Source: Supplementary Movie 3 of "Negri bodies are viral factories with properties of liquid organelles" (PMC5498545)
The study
The authors infect cultured cells with rabies virus and study the cytoplasmic inclusions, called Negri bodies, where the virus transcribes and replicates its genome. They ask what physical kind of structure these are, how they change over time and which viral proteins are needed to form them.

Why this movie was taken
It is part of the live-imaging description of Negri bodies in infected cells. BSR cells (a clone of BHK-21 hamster kidney cells) were infected with rCVSN2C-P-mCherry, a recombinant rabies virus whose phosphoprotein P is fused to mCherry. No drug treatment is stated. There is one greyscale panel: bright signal is P-mCherry, which is concentrated in Negri bodies and also present in the cytosol; structures without P look dark. Imaged by epifluorescence with a 63x objective at 37 °C. The printed clock gives time post infection, from 16:00:00 to 16:41:30 (h:min:s), about 5 s per frame over 499 frames. Scale bar 15 µm. No structures are labelled in the frames.

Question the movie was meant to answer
How do the outline and interior of a Negri body behave over time in a living infected cell, and what does this suggest about its physical nature?

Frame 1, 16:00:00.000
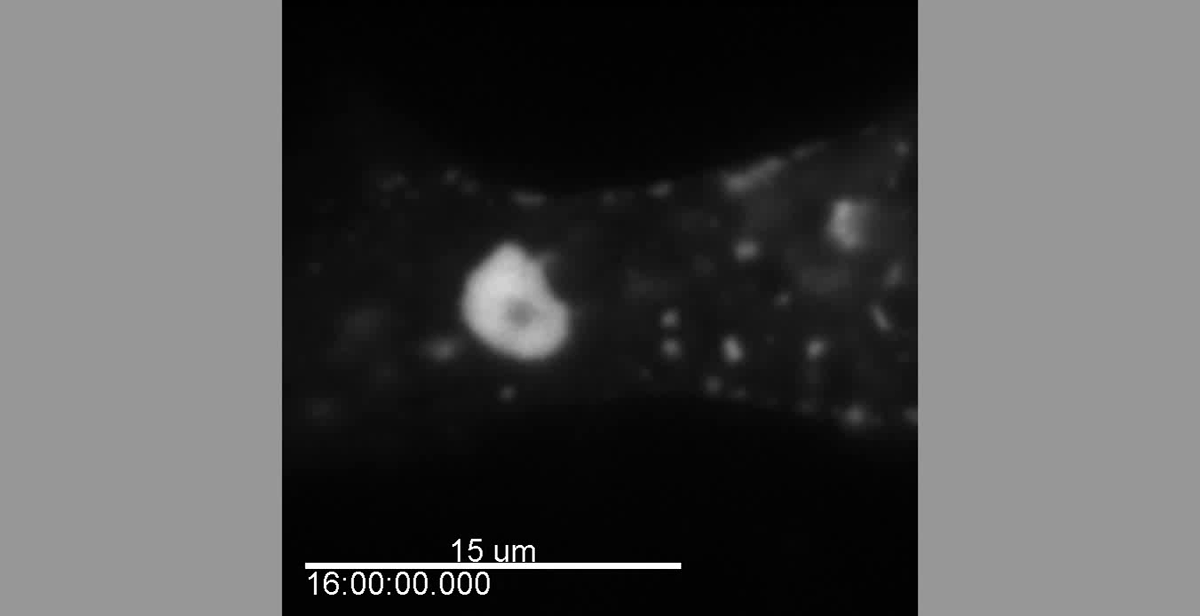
By sixteen hours into infection, this BSR cell has been reorganised around a viral factory. The large Negri body, about 4 to 5 µm across, concentrates P-mCherry far above the dim cytosolic pool. From other work, P is the polymerase cofactor: it links the large protein L to the nucleoprotein-coated RNA genome and also keeps new nucleoprotein soluble, so its accumulation marks where viral RNA is made. The smaller P-positive spots scattered through the cytoplasm and along the cell edges are probably young inclusions or nucleocapsids that have left a factory; a single frame cannot separate these.

The body holds P fairly evenly except for a P-poor pocket about 1 µm wide, which could be trapped cytosol, a membrane-bound compartment or a region of different composition. Its outline is smooth and rounded on most sides but comes to a blunt point at one end, and beside it the flank is indented, as if a P-free organelle presses there. A faint P-containing wisp lies at that notch.

The experiment asks whether this body is a solid aggregate, a membrane-enclosed compartment or a liquid. A liquid should deform under contact, round up again by surface tension and let its internal pocket move or disappear. One still image cannot decide this.

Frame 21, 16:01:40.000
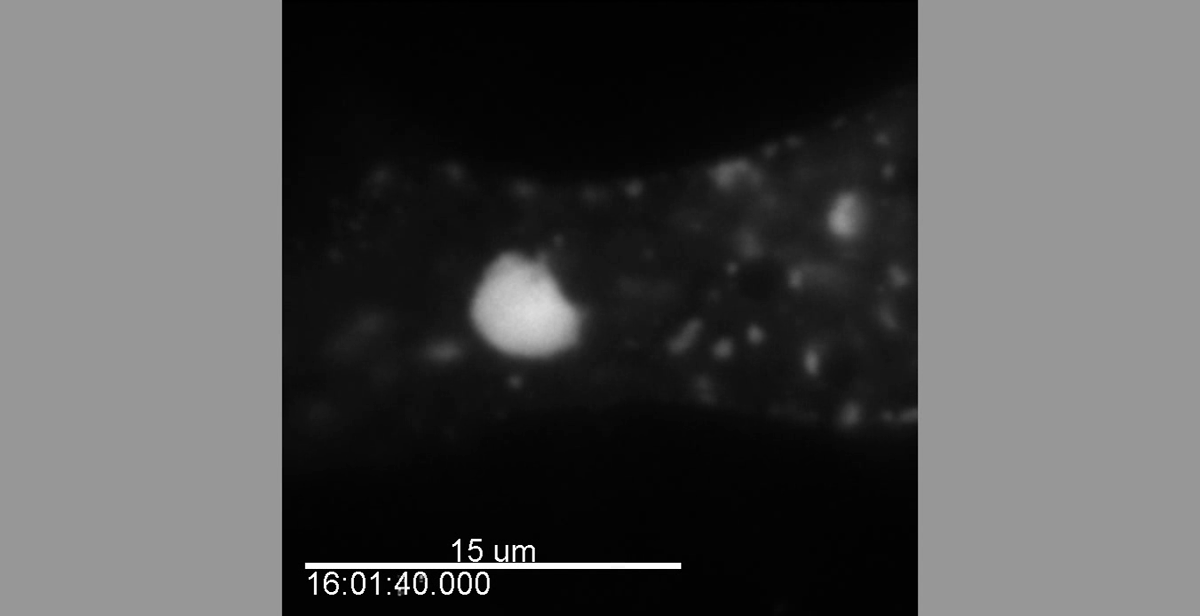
The Negri body lets its P-poor pocket run through the interior, expels it and closes behind it, which is how a liquid behaves. The pocket, about 1 µm wide, moves in bursts: it rests near the middle until 16:00:25, darts about 1 µm toward the flank and back within 10 s, rests again, then darts about 1 µm outward between 16:00:45 and 16:00:50. It presses on until only a thin P-rich rim separates it from the cytosol. That rim opens by about 16:01:20, leaving short P-containing prongs, and by 16:01:40 the flank is almost smooth and the interior evenly filled with P. A rigid aggregate could not let a hole travel through it and heal within seconds. Closure is probably driven by surface tension, and the open rim argues against the pocket merely leaving focus.

Rests broken by runs of at least 0.2 µm/s, one of them reversed, fit a vesicle hauled by motors better than passively drifting cytosol, but P-mCherry cannot show the cargo or its motor. The pocket stays dark, so P does not readily mix into it. Stress-granule protein, which other work found in areas embedded within Negri bodies (PMC5066959), is another candidate. The blunt tip and notch persist, so something local still holds them out of round.

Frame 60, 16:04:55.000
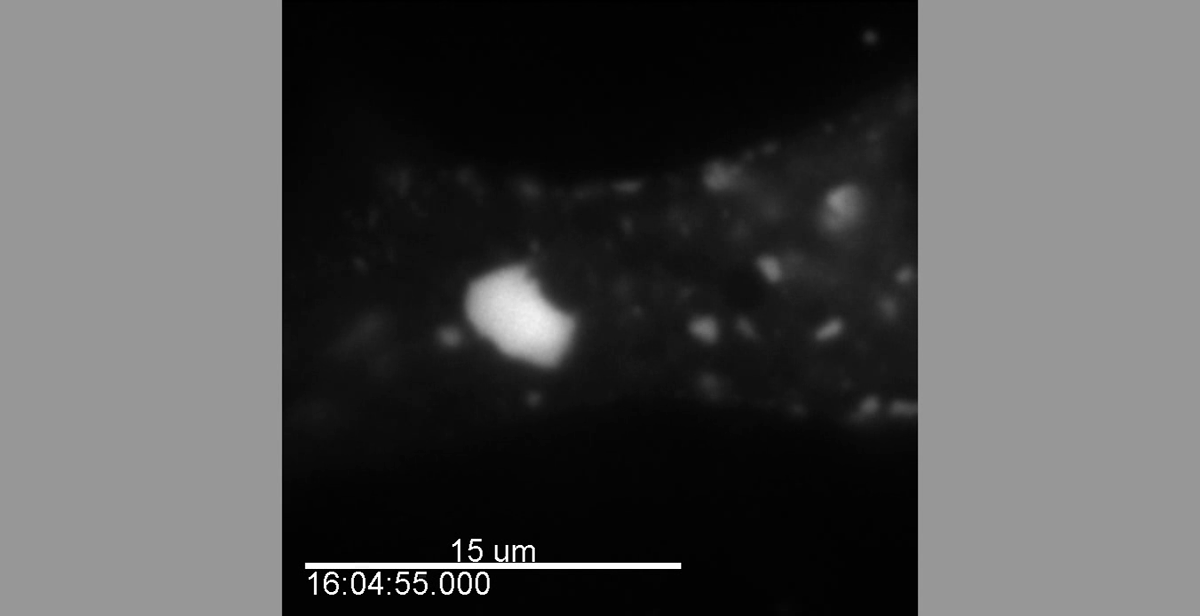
The Negri body is being reshaped from outside, changing within about three minutes from a rounded drop into a longer, angular body with one concave flank. By 16:02:45 the blunt tip has flattened, and the notch broadens into a smooth curve about 2 µm across, as though a rounded, P-free organelle were pressing there. The opposite flank dents, then flattens by 16:04:55. Surface tension alone would round the body up, so neighbouring organelles or cytoskeleton probably hold it in this shape; a slow, viscoelastic interior could also contribute. The P-rich interior stays even and the body remains intact, as expected if the material yields and flows. The wisp at the notch sharpens into a tapered point and then shortens, suggesting local pulling.

Deeper in the cytoplasm, three small P-positive bodies that are still separate at 16:02:25 join into an irregular cluster by 16:02:40 and form one compact body within the next minute. This resembles liquid coalescence, although overlap at different depths could mimic it.

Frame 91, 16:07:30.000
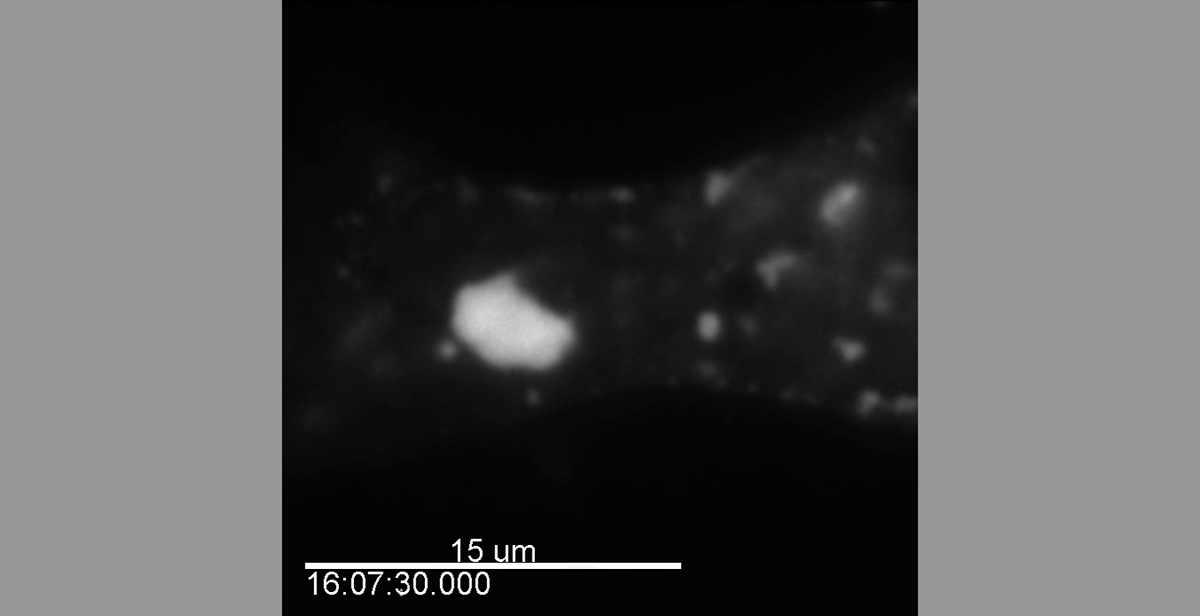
The Negri body loses the dent in one flank and is then dented elsewhere, without becoming any rounder, so its shape seems to be a changing balance between surface tension and its crowded surroundings. By 16:05:45 the concave flank has straightened except beside the tip and the opposite side has rounded out smoothly, but the body is also slightly longer, about 1.6 times as long as wide. Local pressure has probably shifted rather than vanished. From 16:06:10 the opposite side becomes scalloped, with a small notch that is clear at 16:07:05 and largely smoothed by 16:07:30, while the first flank becomes concave again. P stays evenly distributed throughout, which fits material that yields and flows rather than fractures. The persistent tapered tip suggests a local pull or contact that P-mCherry cannot reveal.

The body also spreads toward a small P-positive neighbour until they almost touch, yet the two remain distinct. Closeness alone does not cause fusion here; they may lie at different depths, or a thin layer of cytosol or membrane may separate them.

Deeper in the cytoplasm, one irregular inclusion becomes a compact oval, while another branches beside a round P-free organelle, probably a vacuole, again suggesting local deformation.

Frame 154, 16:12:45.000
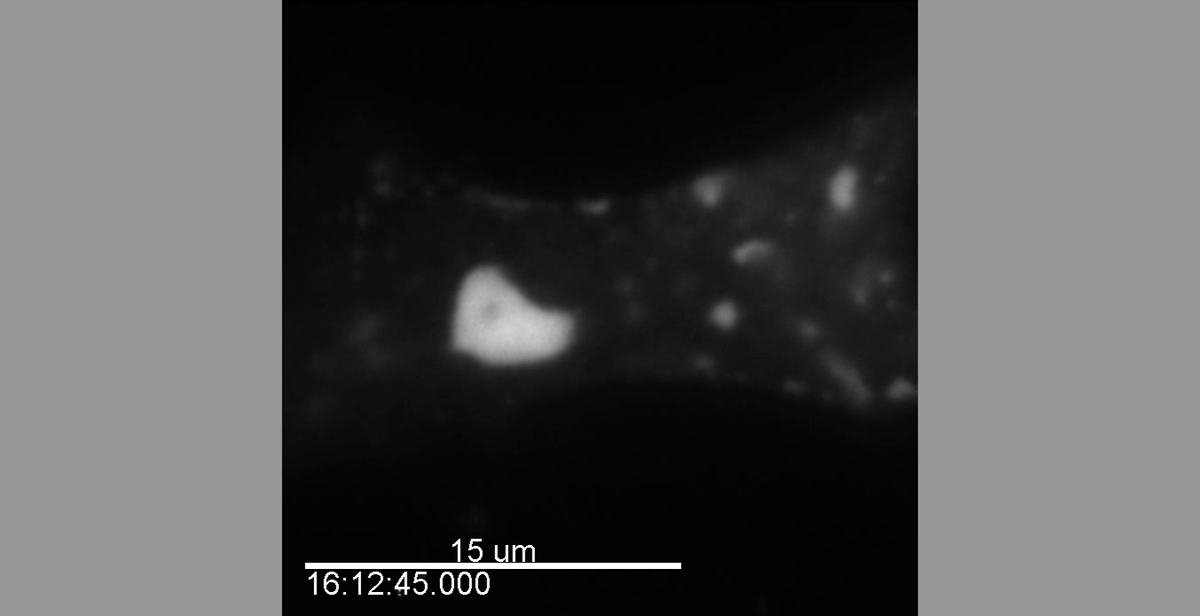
The Negri body now absorbs two small neighbours, the clearest sign so far of liquid-like fusion. A small inclusion beside the long flank reaches the body by a thin neck at 16:10:35, is a bump by 16:10:45 and then sinks into the outline. The other neighbour, which had stayed separate, remains distinct until about 16:10:45, is joined by a P-containing bridge by 16:11:00, thickens its bridge by 16:11:50, and by 16:12:45 is only a blunt corner. The earlier separation was therefore temporary: a thin layer between them probably had to clear before surface tension could pull them together.

The concave flank is bitten into by a P-poor notch at 16:09:15 that is gone 5 s later. A second bite, nearer the tip, opens at 16:09:35 and heals by 16:10:10. A P-free organelle probably brushes along the flank. A new P-poor pocket, about 0.65 µm wide, appears inside at 16:12:40. It may be engulfed cytosol or a vesicle, but its entry is not visible.

Deeper in the cytoplasm, one inclusion stretches into a teardrop by 16:10:10 and later rounds up, while the small body beside it moves about 1 µm farther away, so nearness again does not guarantee fusion.

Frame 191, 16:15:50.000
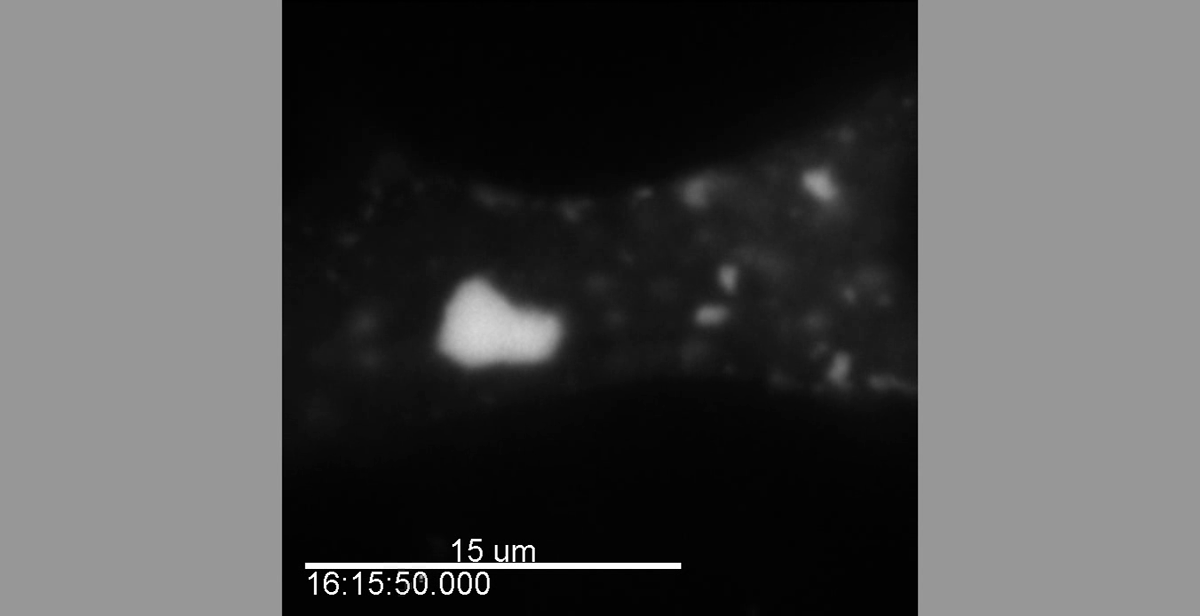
The Negri body expels its second P-poor pocket and absorbs the corner left by the recent fusion, then is squeezed out of round again. The pocket wanders inside the broad lobe until 16:13:00, moves about 0.7 µm to the concave flank by 16:13:05, and there fades into the bay by 16:13:15 with only a pale, open edge left. This repeats the first expulsion with a smaller pocket, and again the flank heals. The exit point remains unsettled: the bay there cuts about 0.5 µm deep at 16:13:50 and relaxes by 16:14:10, as if something P-free still pressed on it. The fused corner is gone and that end is broadly rounded by 16:14:20, as expected if surface tension draws the material into one drop.

The long-concave flank then shallows until about 16:15:30 and dents sharply again by 16:15:50 as the body turns angular. Such a quick return suggests renewed pushing or pulling by its surroundings, since surface tension would not make the dent deeper.

Deeper in the cytoplasm, a small inclusion stretches into an arc by 16:14:20, probably around a P-free organelle, then shortens into a compact body close to a neighbour without fusing.

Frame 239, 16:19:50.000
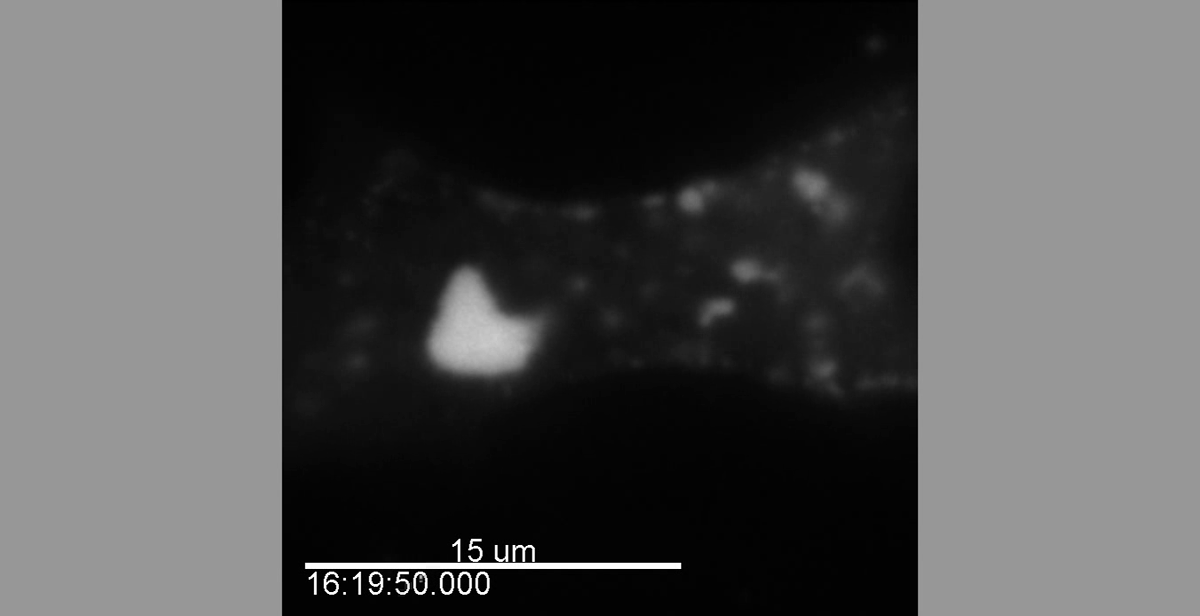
The Negri body is drawn into a two-armed shape around a deepening bay, so for these four minutes outside forces outweigh its surface tension. The dent seen at 16:15:50 becomes a smooth curve by 16:17:50, probably moulded by a rounded, P-free organelle. On one side of the bay, the blunt lobe tapers by 16:17:10, hooks upward by 16:17:50 and ends as a faint, blurred wisp. That arm is probably thinning or leaving the focal plane while some of its material flows back into the body. On the other side, a broad dome narrows steadily into a cone. The far flank fills out, becomes angular by 16:19:10, then flattens. P stays even throughout and nothing visibly breaks off, which fits flowing material, although sustained points show that a liquid need not look spherical in crowded cytoplasm.

Deeper in the cytoplasm, one elongated inclusion rounds up by 16:17:10, then bends and stretches again by 16:19:50, so small bodies show the same reversible deformation.

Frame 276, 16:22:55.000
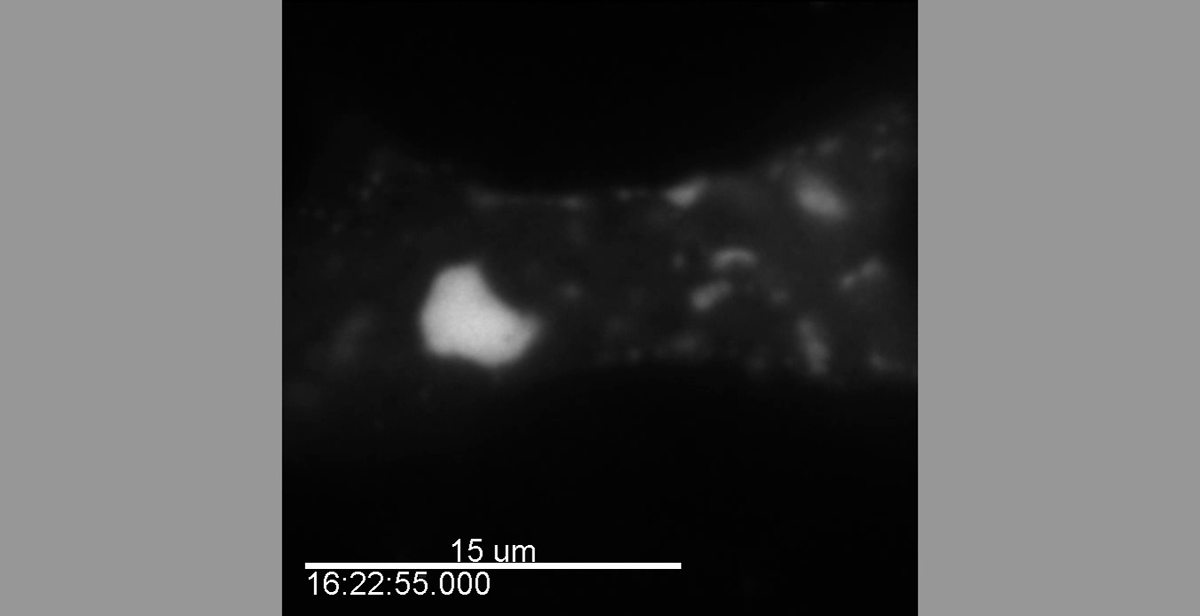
The Negri body recovers from the two-armed stretch without losing its arms, which shows that the deformation is reversible. The narrow cone shortens and broadens from 16:20:50, becoming a blunt dome by 16:21:55, as expected if a sideways squeeze or pull eases and surface tension draws material back. The blurred wisp on the other arm persists until 16:21:20, then gives way to a solid, P-rich corner by 16:21:55. Material probably flowed into that arm, although a return to focus could contribute. The bay between them tightens into an angular notch, then opens into a shallow curve by 16:22:55, so the putative organelle there has probably shifted or relaxed its contact.

Recovery is incomplete: the far flank gains a small dent by 16:22:25, and a faint P-poor spot near the arm is too weak to call a new pocket.

Deeper in the cytoplasm, a two-lobed inclusion becomes irregular, then forms one oval by 16:21:55, consistent with coalescence. A smaller one draws out into two lobes joined by P, then compacts without clearly dividing.

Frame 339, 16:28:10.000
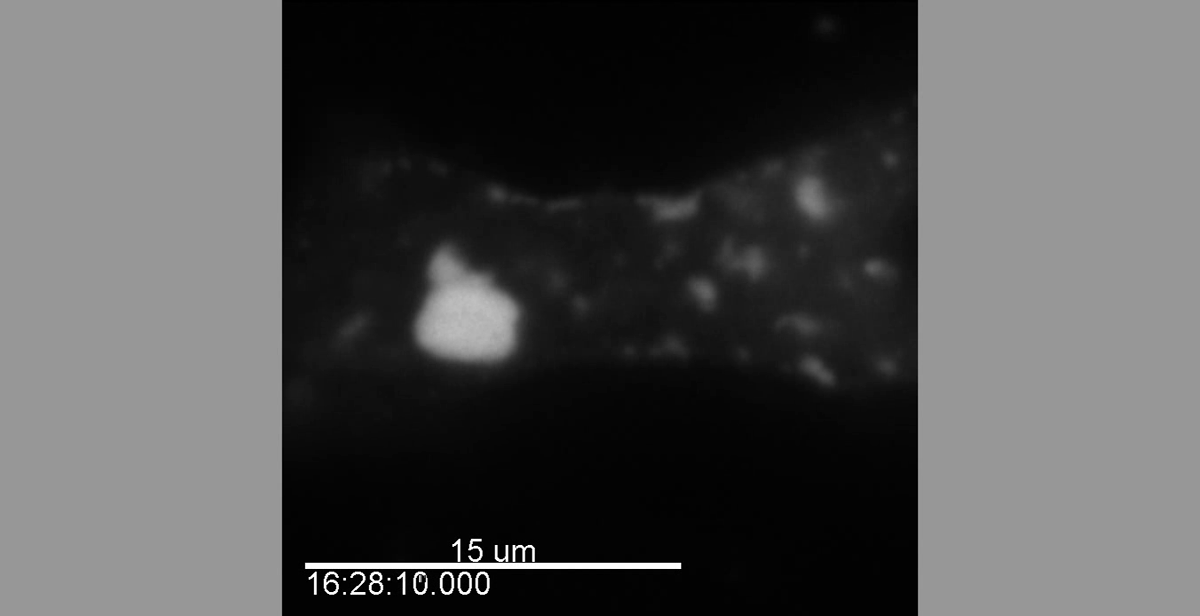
The Negri body starts to pinch off a small bud, takes it back, and is then cut again at the same place. The arm beyond the bay shortens into a blunt shoulder by 16:25:30, as surface tension would favour, while the opposite dome narrows. A P-poor spot lies at its base at 16:25:30, and by 16:26:25 both sides are indented around a knob about 2 µm wide. The indentations fill, and by 16:27:40 the knob has become a smooth dome, so the first pinch fails. Just before, a P-poor patch lies on one side of the dome's base at 16:27:30 and on the other side 5 s later, as though a small P-free body had crossed.

Between 16:27:50 and 16:27:55 a P-poor band cuts across the dome, leaving a dimmer, pointed knob with a low bump beside it by 16:28:10. Surface tension would favour reabsorbing so short a bud, and a cut this abrupt is more likely made by a P-free organelle sliding across or through it; tilting out of focus could also dim the knob. Fission is not shown. A faint P-poor slit persists in the main drop for minutes, so not every pocket is expelled quickly.

At the cell edge, a compact inclusion spreads along the cell margin. Deeper in, an arc-shaped one compacts by 16:23:50, then stretches and becomes irregular, so the small bodies remain deformable too.

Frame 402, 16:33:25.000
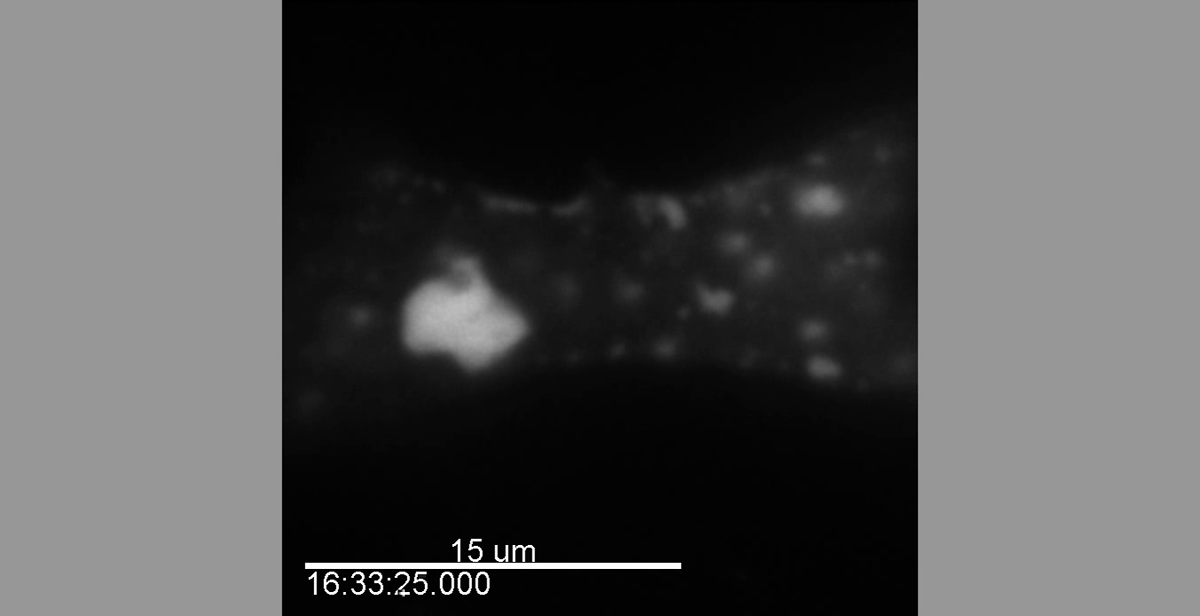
The Negri body takes back its bud, then admits a P-poor pocket from the cytosol and begins to push it out, so the liquid-like cycle is now seen from its start. By 16:29:00 the knob has merged into a smooth cone. At 16:29:15 a bay cuts in beside it, and by 16:29:30 a pocket about 1 µm wide lies at the head of that bay, joined to it by a paler channel that a P-rich lip closes by 16:29:55. Something P-free has probably pushed in through the flank and been engulfed.

The pocket crosses to the far side of the lobe by 16:30:15 and rests against a thin rim without breaking it. It draws out a tail at 16:31:25, returns inward and is round again by 16:31:50. Near the tip its rim opens from 16:32:55, and by 16:33:25 a faint, partly open hook surrounds it, so expulsion is under way but not complete. A second P-poor slit appears near the opposite flank at 16:32:30 and is gone by 16:33:05, by opening or leaving focus. Another end sharpens to a point, so outside forces still act.

Deeper in the cytoplasm, an elongated inclusion becomes two-lobed at 16:29:55 and parts into two bodies by 16:30:50 that stay separate, either a true division or two overlapping bodies moving apart.

